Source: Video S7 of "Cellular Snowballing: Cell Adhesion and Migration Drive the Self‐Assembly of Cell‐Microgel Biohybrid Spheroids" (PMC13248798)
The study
The authors culture adherent mammalian cells together with gelatin methacryloyl (GelMA) hydrogel microparticles (microgels) of different sizes, on flat non-adhesive dishes or in U-bottom wells, and follow what the mixtures do over time.

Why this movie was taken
It is the medium-microgel condition of a U-bottom-well series that also has small microgels, large microgels, cells alone and microgels alone. NIH/3T3 mouse fibroblasts (about 15 µm in suspension; 600000 cells per mL, 200 µL per well) were mixed with medium microgels (about 76 µm across) in a low-attachment U-bottom 96-well plate. Imaged on an Incucyte S3 with a 4x objective, every 30 min for 5 days, with medium refreshed daily. Left panel: brightfield. Right panel: green fluorescence channel of the same field; the green presumably marks the cells, but the paper does not state the label for this movie. Printed clock (days, hours, minutes) runs from 0d00h00m to 5d00h30m. Scale bar 1 mm.

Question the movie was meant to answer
How are the cells and microgels arranged in the well over five days, and does the size or shape of the area they occupy change, and when?

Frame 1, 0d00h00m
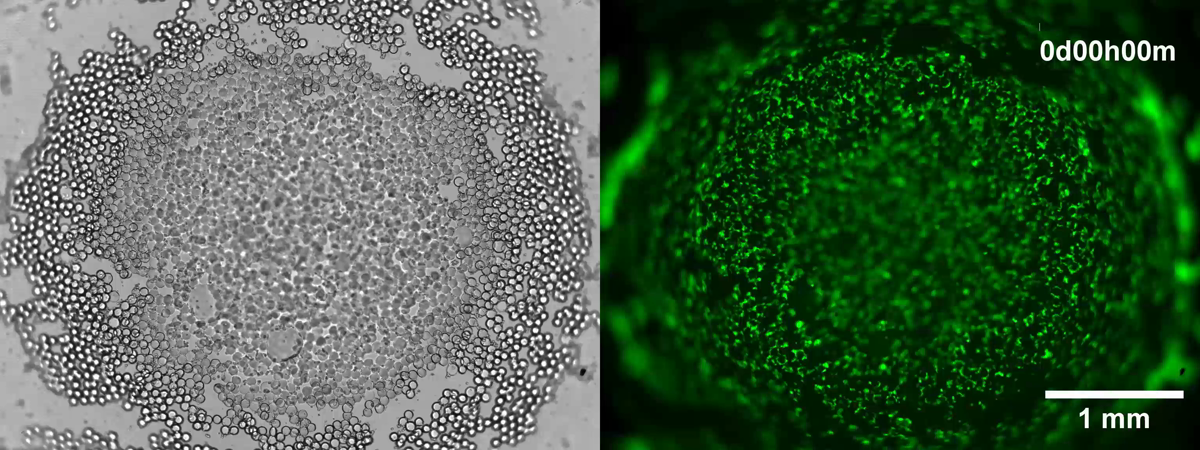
The system is a loose granular bed of soft, cell-sticky beads seeded with fibroblasts, about 120,000 per well. Gelatin keeps integrin-binding motifs, so NIH/3T3 cells, which cannot grip the low-attachment plastic, can hold only the microgels and one another. In other gelatin and collagen matrices, fibroblasts attach within hours, spread, and pull through actomyosin tension on their adhesions. A cell bridging two beads could therefore draw them together, and many such bridges could shrink the whole bed. The experiment probes whether, and when, this happens with beads about five times a cell's diameter.

At time zero the mixture appears settled but not yet bound into a tissue. The microgels remain distinct spheres, crowded at the bottom of the bowl and thinning up its walls into a ragged rim with bare gaps, and the bed spans nearly the whole field, about 4 mm. In the ring that is in focus, the presumed cell signal forms small clusters and short branched strands around dark, bead-sized spaces, so the cells lie in the pores between microgels rather than inside them. The curved floor puts the centre and rim out of focus, so their softer signal does not mean fewer cells. Gravity and the bowl shape probably set this arrangement; nothing yet shows cell-generated force.

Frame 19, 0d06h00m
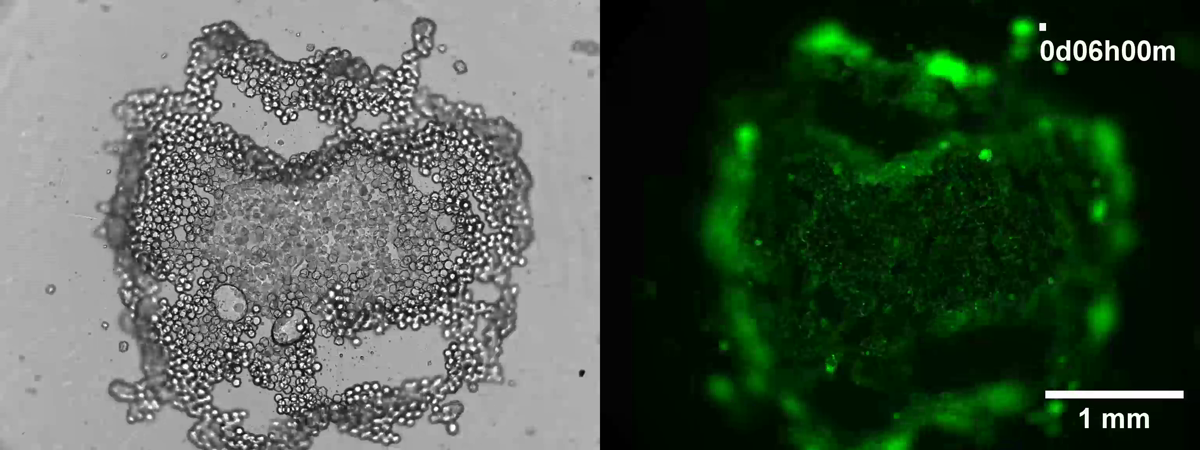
The bed has begun to act as a cohesive sheet that pulls inward, probably because fibroblasts now grip neighbouring microgels and one another and tension the bridges between them. Its main body narrows from about 4.3 to 3.2 mm in the first two hours, then only to about 3.0 mm by 6 h. Beads sliding down the bowl explain little of this: the microgel-only well settles by only about 0.1 mm at the start and then stays put, whereas cells alone clump within the same two hours. The earliest pull may therefore rest on cell-cell adhesion as well as on grip on the gelatin, to which NIH/3T3 cells are known to adhere [PMC7510466].

Cohesion is clearest where the bed tears. Gaps above and below the core widen while bead chains still span them, and the core's upper edge buckles into a notch. Loose grains sliding downhill should close such gaps, so uneven tension across a patchy network fits better. The outline turns from round to squarish, and microgels stack into a thick rim with strong, blurred cell signal.

In the core, the presumed cell signal becomes finer and dimmer. Cells could be flattening onto beads, but a focus shift could do the same, and cell shape is not resolved.

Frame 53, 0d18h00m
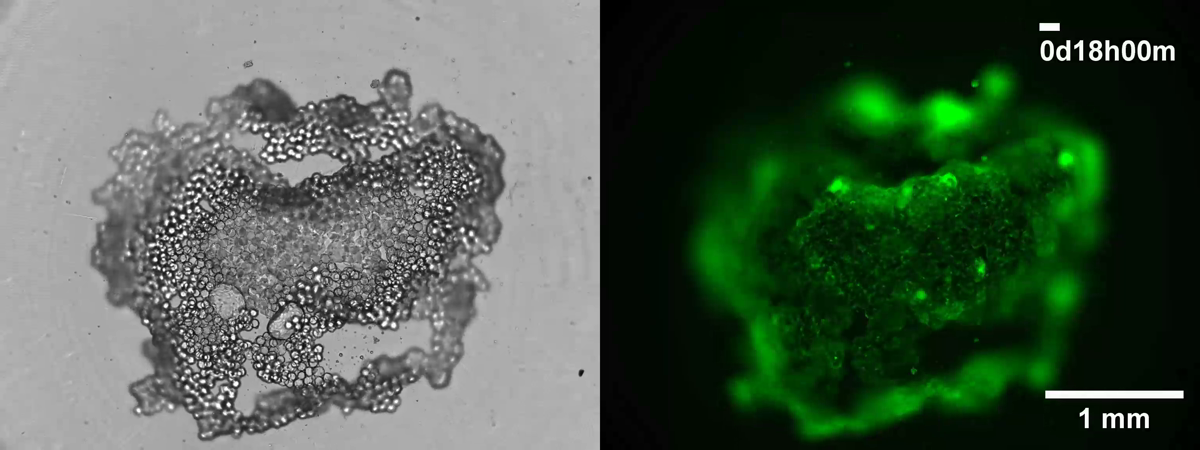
The bed now contracts more slowly and unevenly, behaving as a connected body whose parts are reeled in rather than as loose grains. From 6 to 18 h it loses roughly 15% of its height, from at least 3.1 to about 2.7 mm, but only about 5% of its width. The upper strand, held to the core by side bridges, keeps its knobs while approaching it, narrowing the gap between them, and the core's sharp notch relaxes into a smooth concave edge. Fibroblast tension across the side bridges probably draws the strand in, with gravity helping. The lower gap persists, so the pull is not uniform. The rim blurs, perhaps lifting or folding, though a focus change could contribute.

Bright, compact bodies, presumably clusters of cells, arrive on the core's upper edge from about 8 h and stay there. Smaller bodies join one of them at about 10 h, giving it a briefly pointed outline before it rounds up again, so this is docking and merging rather than outgrowth. By 18 h its signal opens into a crescent beside stringy signal along the edge, which fits cells beginning to spread from the clusters onto beads. The core signal also recovers, so its earlier dimming need not mean cell loss; division, spreading or focus could each brighten it.

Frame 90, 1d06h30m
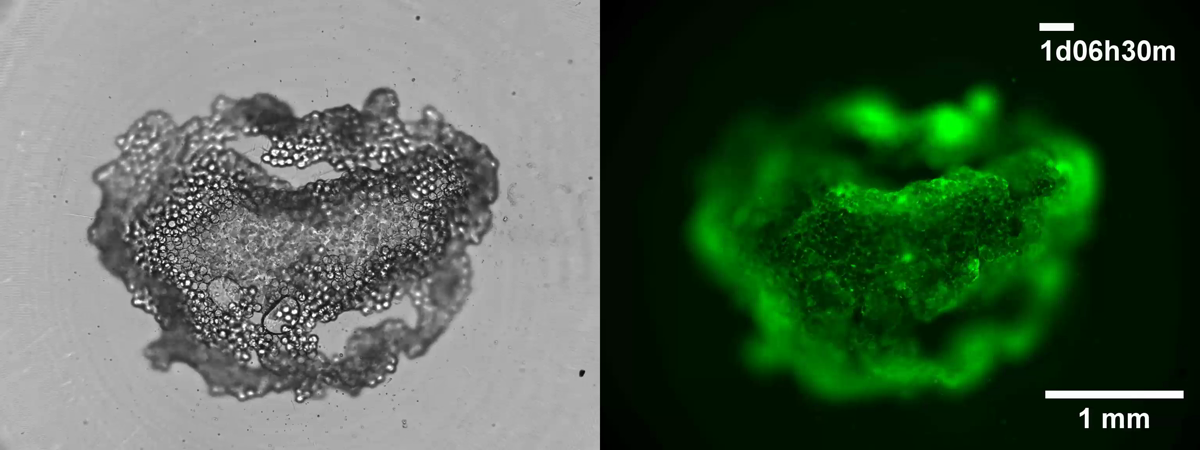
The fibroblast-microgel bed keeps contracting along one axis, its loosely attached margins drawn in around a fairly stable core. Its height falls by roughly another 15%, from about 2.65 to 2.25 mm, while its width holds near 3 mm. The change is gradual, as expected of sustained tension that slowly rearranges beads rather than a sudden collapse. Two large clear bodies in the core barely move as the lower strand approaches them. That strand thickens, closing the small lower-left gap and narrowing the larger one. The upper gap also shortens from one end, so holes probably close as cells bridge beads across their narrow corners. The strand blurs as it thickens, so folding or lifting may contribute to the lost area.

Along the core's upper edge, compact bodies give way to a more continuous, speckled band of presumed cell signal, consistent with cells spreading from clusters. Division may add cells, but background also rises, so brightness alone cannot show growth.

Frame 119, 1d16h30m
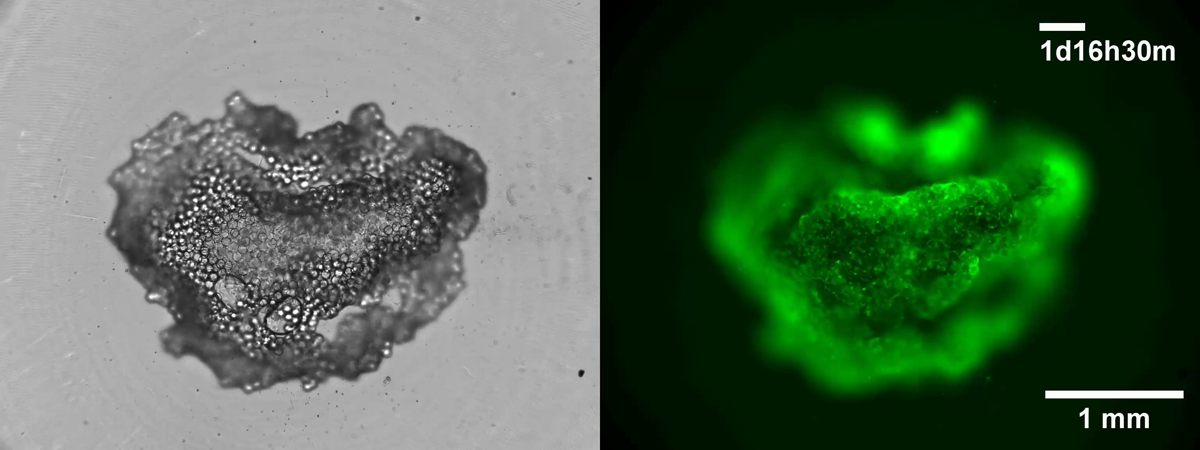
The fibroblast-microgel bed now shortens along its long axis too, so the earlier mostly one-axis contraction has become a general inward pull. Its width, which had held near 3 mm, falls about 7% to 2.75 mm, while its height loses only about 4%, to roughly 2.2 mm. Most of the narrowing comes after about 1d11h, led by the side where a loose, single-looking layer of beads turns dark and blurred. That margin is probably being reeled in and thickening or folding upward, so some of the lost area may be material stacked out of plane.

The upper gap shrinks to a slit as its strand is drawn against the core, leaving a notch between two knobs, and the lower gap also narrows. The two clear bodies barely shift, so the core still acts as an anchor. Presumed cell signal there stays finely speckled and lines the upper edge, consistent with attached cells keeping tension. The rising background rules out reading growth from brightness.

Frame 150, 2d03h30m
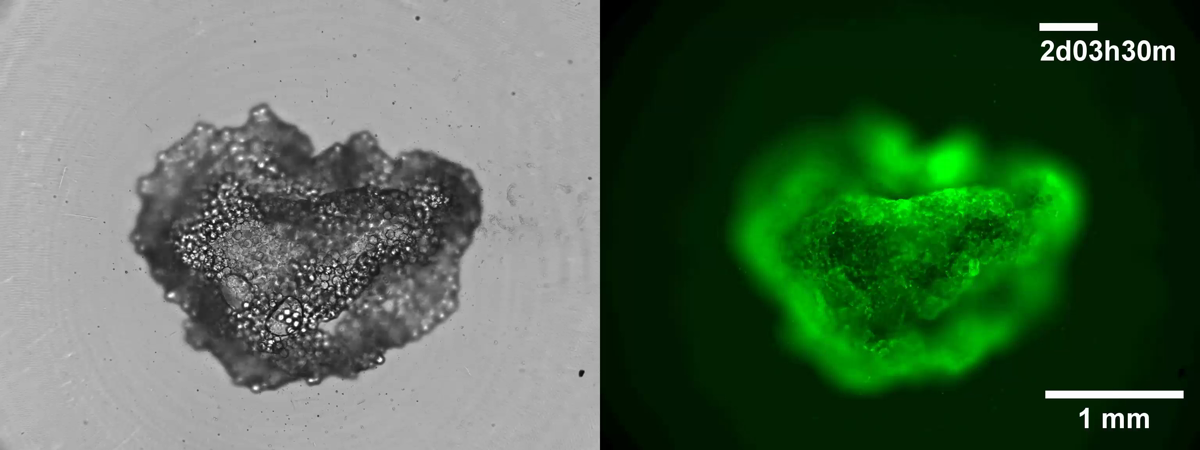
The fibroblast-microgel bed closes its remaining visible tears and becomes a continuous heart-shaped body, while its margin keeps reeling inward. Width falls about 7%, to 2.55 mm, and height about 4%, to nearly 2.1 mm. The narrowing is steady across these 11 h and comes from the side left of the core, while the opposite edge hardly moves. This contraction is therefore still lopsided, probably because the thinner, less packed margin yields more to cell tension.

The upper slit vanishes as its strand meets the core, and beads fill the lower gap from its corners until no bare space remains. Presumed cell signal stays weak there, so the new bridge may be thin or sparsely populated, though defocus could also dim it. Gap closure may be shifting the bed from loosely linked parts to one load-bearing network.

The core is no longer a fully fixed anchor: its left side and nearby clear body now shift slightly inward. Speckled signal persists throughout, consistent with attached cells.

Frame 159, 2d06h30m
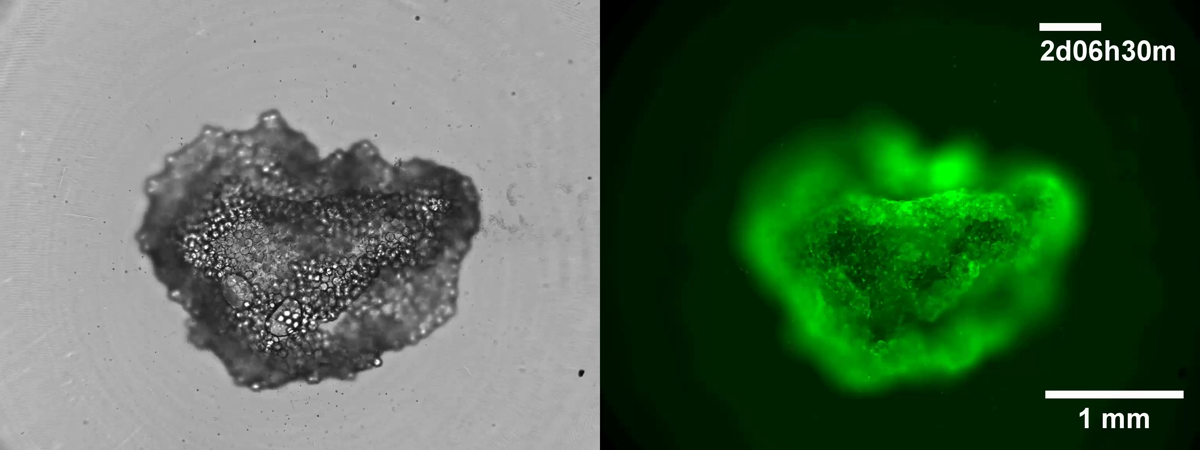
The now continuous fibroblast-microgel bed keeps contracting slowly and lopsidedly. Width and height each fall about 2-3% in 3 h, to roughly 2.5 and 2.0 mm. Most of this comes from the upper-left lobe, whose knobbed margin and tallest knob move toward the core, while the right and lower edges barely shift. The lobe keeps its knobs as it moves, so its beads travel as a linked group. Sustained fibroblast tension on a more compliant margin probably explains this, though some area may again be lost to upward folding.

The notch persists, and the core's speckled signal keeps nearly the same pattern, so large-scale bead rearrangement there is limited. On the core's lower edge, presumed cell signal forms a stable ring about one microgel across, consistent with cells coating a bead's surface. The left clear body's outline fades without obvious displacement. Because nearby beads also change contrast, a height or focus shift is likelier than its filling with cells.

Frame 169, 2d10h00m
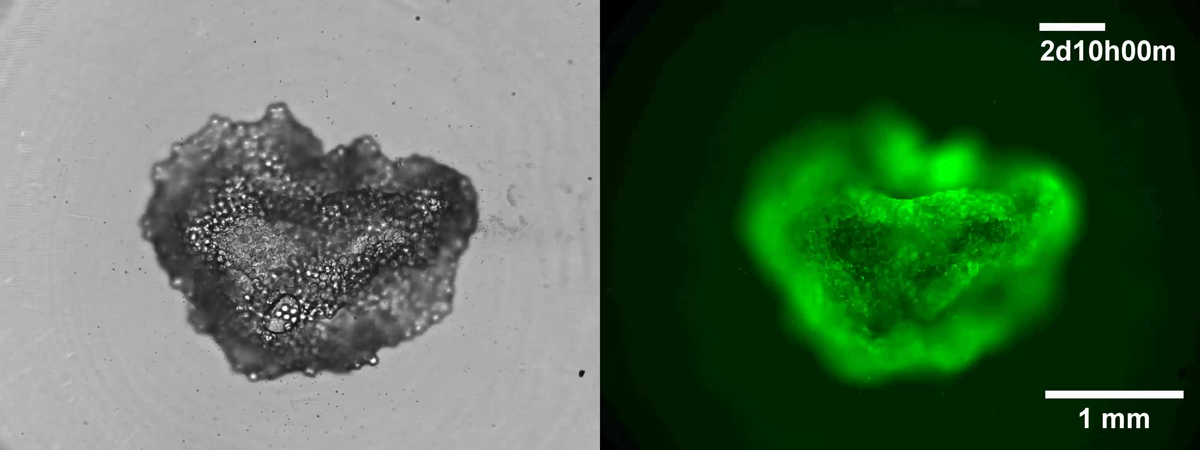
The bed contracts only slightly now, keeping its heart shape and moving mostly as one piece. Width slips about 2%, to roughly 2.45 mm, while height stays near 2.0 mm. Both upper and lower edges drift the same way by about 0.05 mm while marks on the well stay put, so this is displacement of a connected body, perhaps sliding on the non-adhesive bowl as uneven tension shifts its balance, rather than shortening.

At 2d09h30m focus briefly falls on the margin, and the core blurs. The margin resolves into packed, distinct beads with speckled presumed cell signal, including along the lower side, so cells do occupy much of the bridge that closed the lower gap, although one dark patch remains. Margin and core therefore lie at different heights, probably as a cup with a raised rim, supporting bowl curvature or upward folding as contributors to the reduced area. The outline barely changes, so blur was not hiding its true extent.

The bead-sized ring on the core's lower edge softens but stays in place, so it still fits cells coating one bead, although a single ring is weak evidence.

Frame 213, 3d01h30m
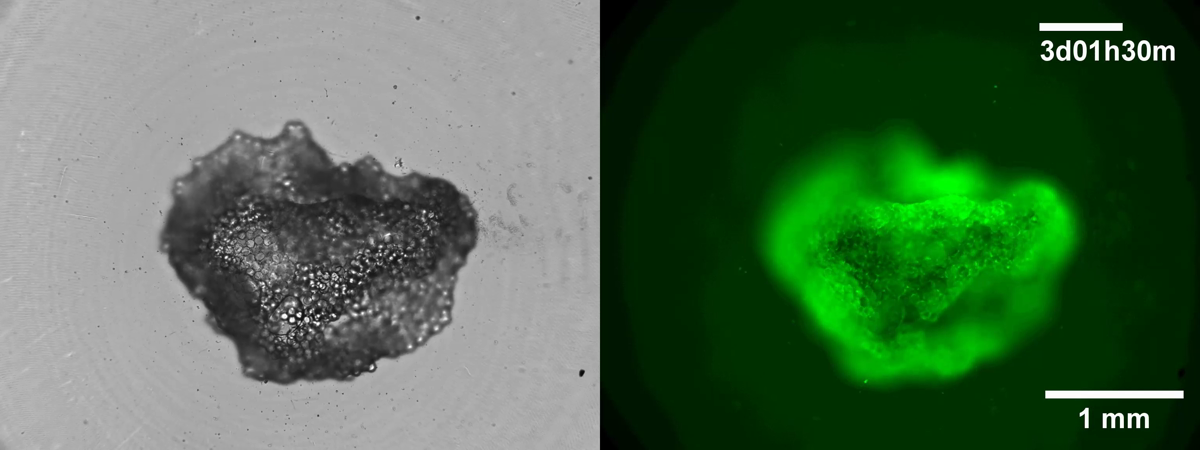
The fibroblast-microgel bed keeps contracting slowly and fairly steadily, without stalling after its tears closed. Over 15.5 h it narrows from about 2.45 to 2.3 mm and shortens from about 2.0 to 1.9 mm. The left and upper-left margins supply nearly all the loss, while the right and lower edges hold, so this is shortening rather than the whole-body drift of the last interval. The heart's notch flattens toward a shoulder and the core's upper edge shifts inward, so tension now deforms the core too.

Presumed cell signal along the core's lower left gradually resolves into bead-sized outlines. This honeycomb fits fibroblasts lining the pores and wrapping microgels, better evidence of coating than the earlier lone ring, though improving focus may help reveal it.

Both large clear bodies persist. The one near the core's lower tip keeps part of its smooth wall, with beads showing through it, and the other is gradually shaded by the margin thickening beside it while its rounded edge stays visible. Each is about 0.25-0.3 mm across, three to four times a medium microgel, and has held a closed, rounded wall since the first hour, so they are probably oversized microgels, for example fused droplets, rather than spaces between beads.

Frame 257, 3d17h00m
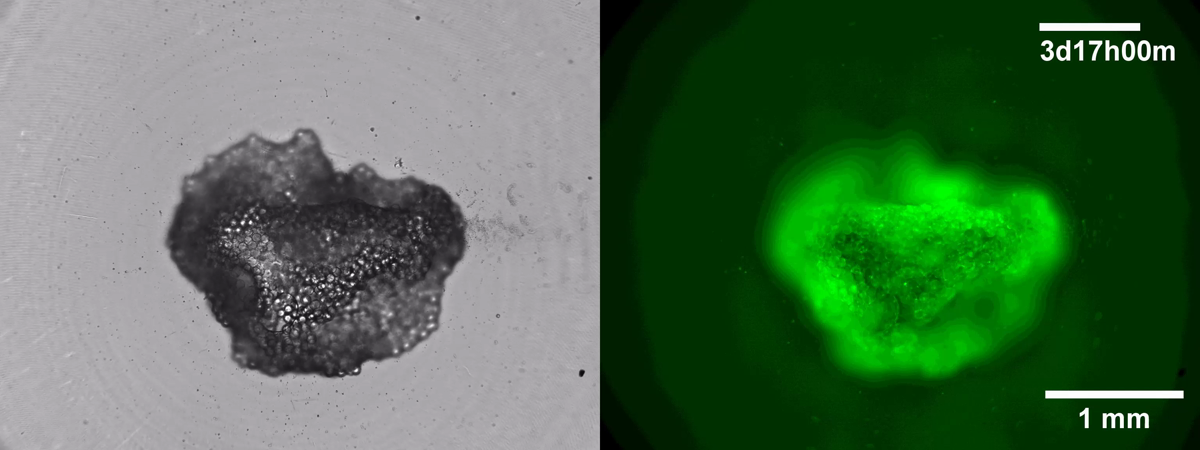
The fibroblast-microgel bed keeps shrinking, a little more slowly than before, but now draws in from all sides. Width falls from about 2.3 to 2.2 mm and height from 1.9 to 1.8 mm, roughly 9% of the projected area in 15.5 h. The right edge, previously the holdout, retracts too, and the left, upper and lower edges each move inward by a similar 0.03-0.07 mm. Tension probably now reaches across the continuous bed, so the better-packed side yields as well, though a small whole-body shift may contribute.

The core's concave upper edge pulls nearly straight and keeps its dense, speckled presumed cell signal, consistent with a taut, cell-rich band. The dark, rounded lobe beside the core's lower left, most obvious from about 3d11h, is the second large clear body, which keeps its rounded edge and place as the margin gathers against it and passes less light. The margin is therefore probably thickening or folding there, and the honeycomb softens beside it, so some lost area again reflects stacking. Bead-sized outlines persist at the core's lower tip, next to the wall of the other large body, supporting cells wrapping microgels.

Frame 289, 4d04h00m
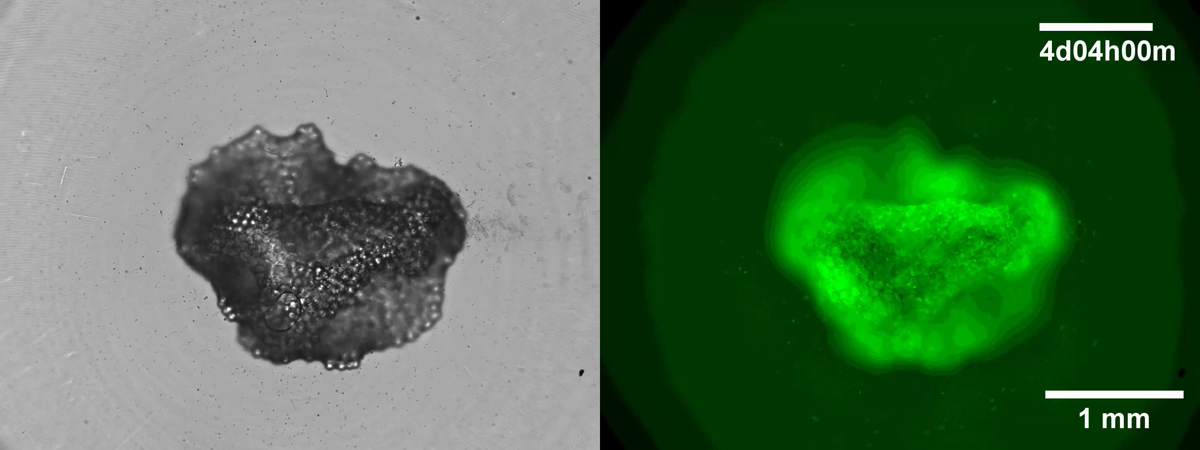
The fibroblast-microgel bed is contracting more slowly and again unevenly, as expected if cell tension is approaching balance with the resistance of packed beads. Over 11 h its projected area falls about 3%, less than half the earlier hourly rate. Its width also falls only about 3%, to roughly 2.1 mm, mostly from the left margin after about 4d00h. Height stays close to 1.8 mm, because the upper and lower edges drift the same way by about 0.05 mm, another small shift of a connected body. The right edge, which joined in during the last interval, now holds, so last interval's spread of retraction to all sides was not sustained.

The core darkens in transmitted light while margin beads sharpen along the upper and lower-left edges. Denser packing could contribute, but focus moving toward a raised rim is likelier. Those beads remain distinct, so the microgels have not visibly fused or dissolved. The large body at the core's lower tip also regains a clear, closed outline, which supports an oversized microgel.

Presumed cell signal beside the core's lower left resolves into bead-sized rounded patches, then softens, consistent with cells coating margin microgels. The honeycomb at the lower tip fades, probably through defocus, while the speckled upper band stays straight.

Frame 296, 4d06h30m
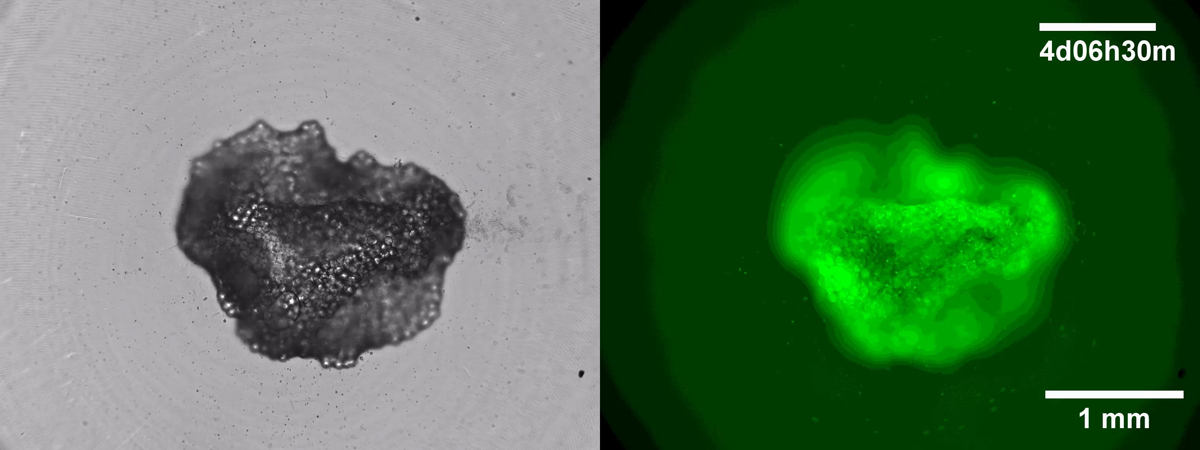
The fibroblast-microgel bed holds its size and shape over these 2.5 h, staying near 2.1 by 1.8 mm, with only a slight upward drift. Its slow contraction is too small to detect over so short a time, so this neither shows nor rules out a balance between cell tension and bead resistance.

At 4d06h00m focus briefly moves to the margin, where the upper lobe and lower-right flap resolve into packed, still-separate beads while the core blurs. The bed therefore still has margin and core at different heights, probably as a cup, and its compact footprint partly reflects that depth.

Fine, speckled presumed cell signal covers both in-focus flaps, so fibroblasts persist among the margin beads after four days. Their coverage is patchy: some dark areas in the lower-right flap remain when it is sharp, so its weak signal is not only defocus and probably includes sparsely populated beads. Back in focus, the core shows the same straight upper band and bead-sized patches at its lower left.

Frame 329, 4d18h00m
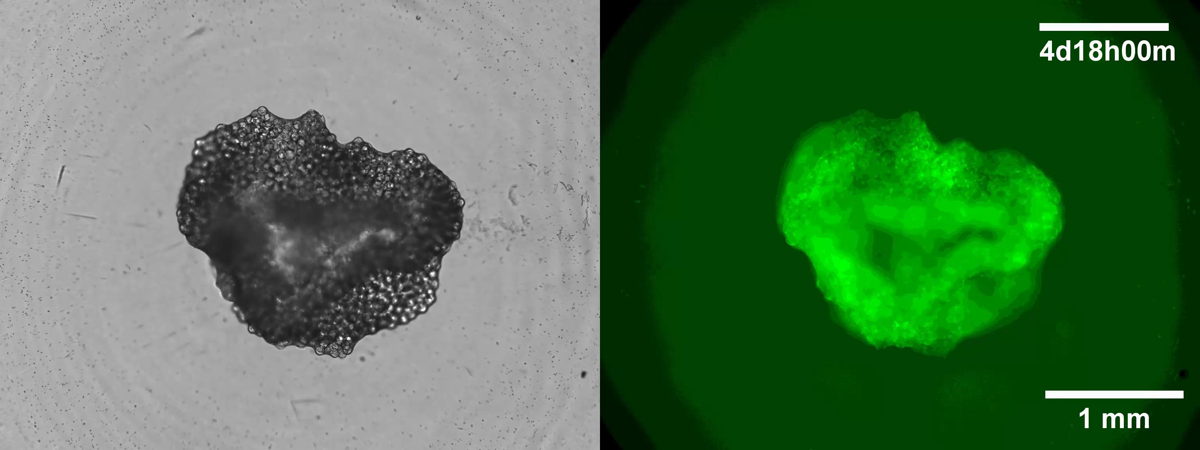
The fibroblast-microgel bed still contracts, but so slowly that its dimensions stay near 2.1 by 1.8 mm. Its projected area falls about 3% in 11.5 h, roughly 0.25% per hour, the same low rate as in the half day before 4d04h and about a third of that on the third day. Cell tension therefore probably still slightly exceeds the resistance of packed beads, and contraction into depth would escape this view. The outline keeps its knobs and notch while all of it creeps about 0.1 mm toward the upper side, so the bed moves as one linked body.

Between 4d12h30m and 4d13h00m focus moves to the raised margin and stays there. The margin microgels remain packed, rounded and separate, and fine presumed cell signal runs among them, dense in the upper lobe but patchy in the lower-right flap, supporting uneven seeding there.

A curved crease in the core and a patch to its left are weak in presumed cell signal yet pass more light than their surroundings. They are probably thinner, sparsely populated places rather than dense or dead ones. The crease became clearer before the focus shift, so it may be deepening, but small focus changes could also reveal it.

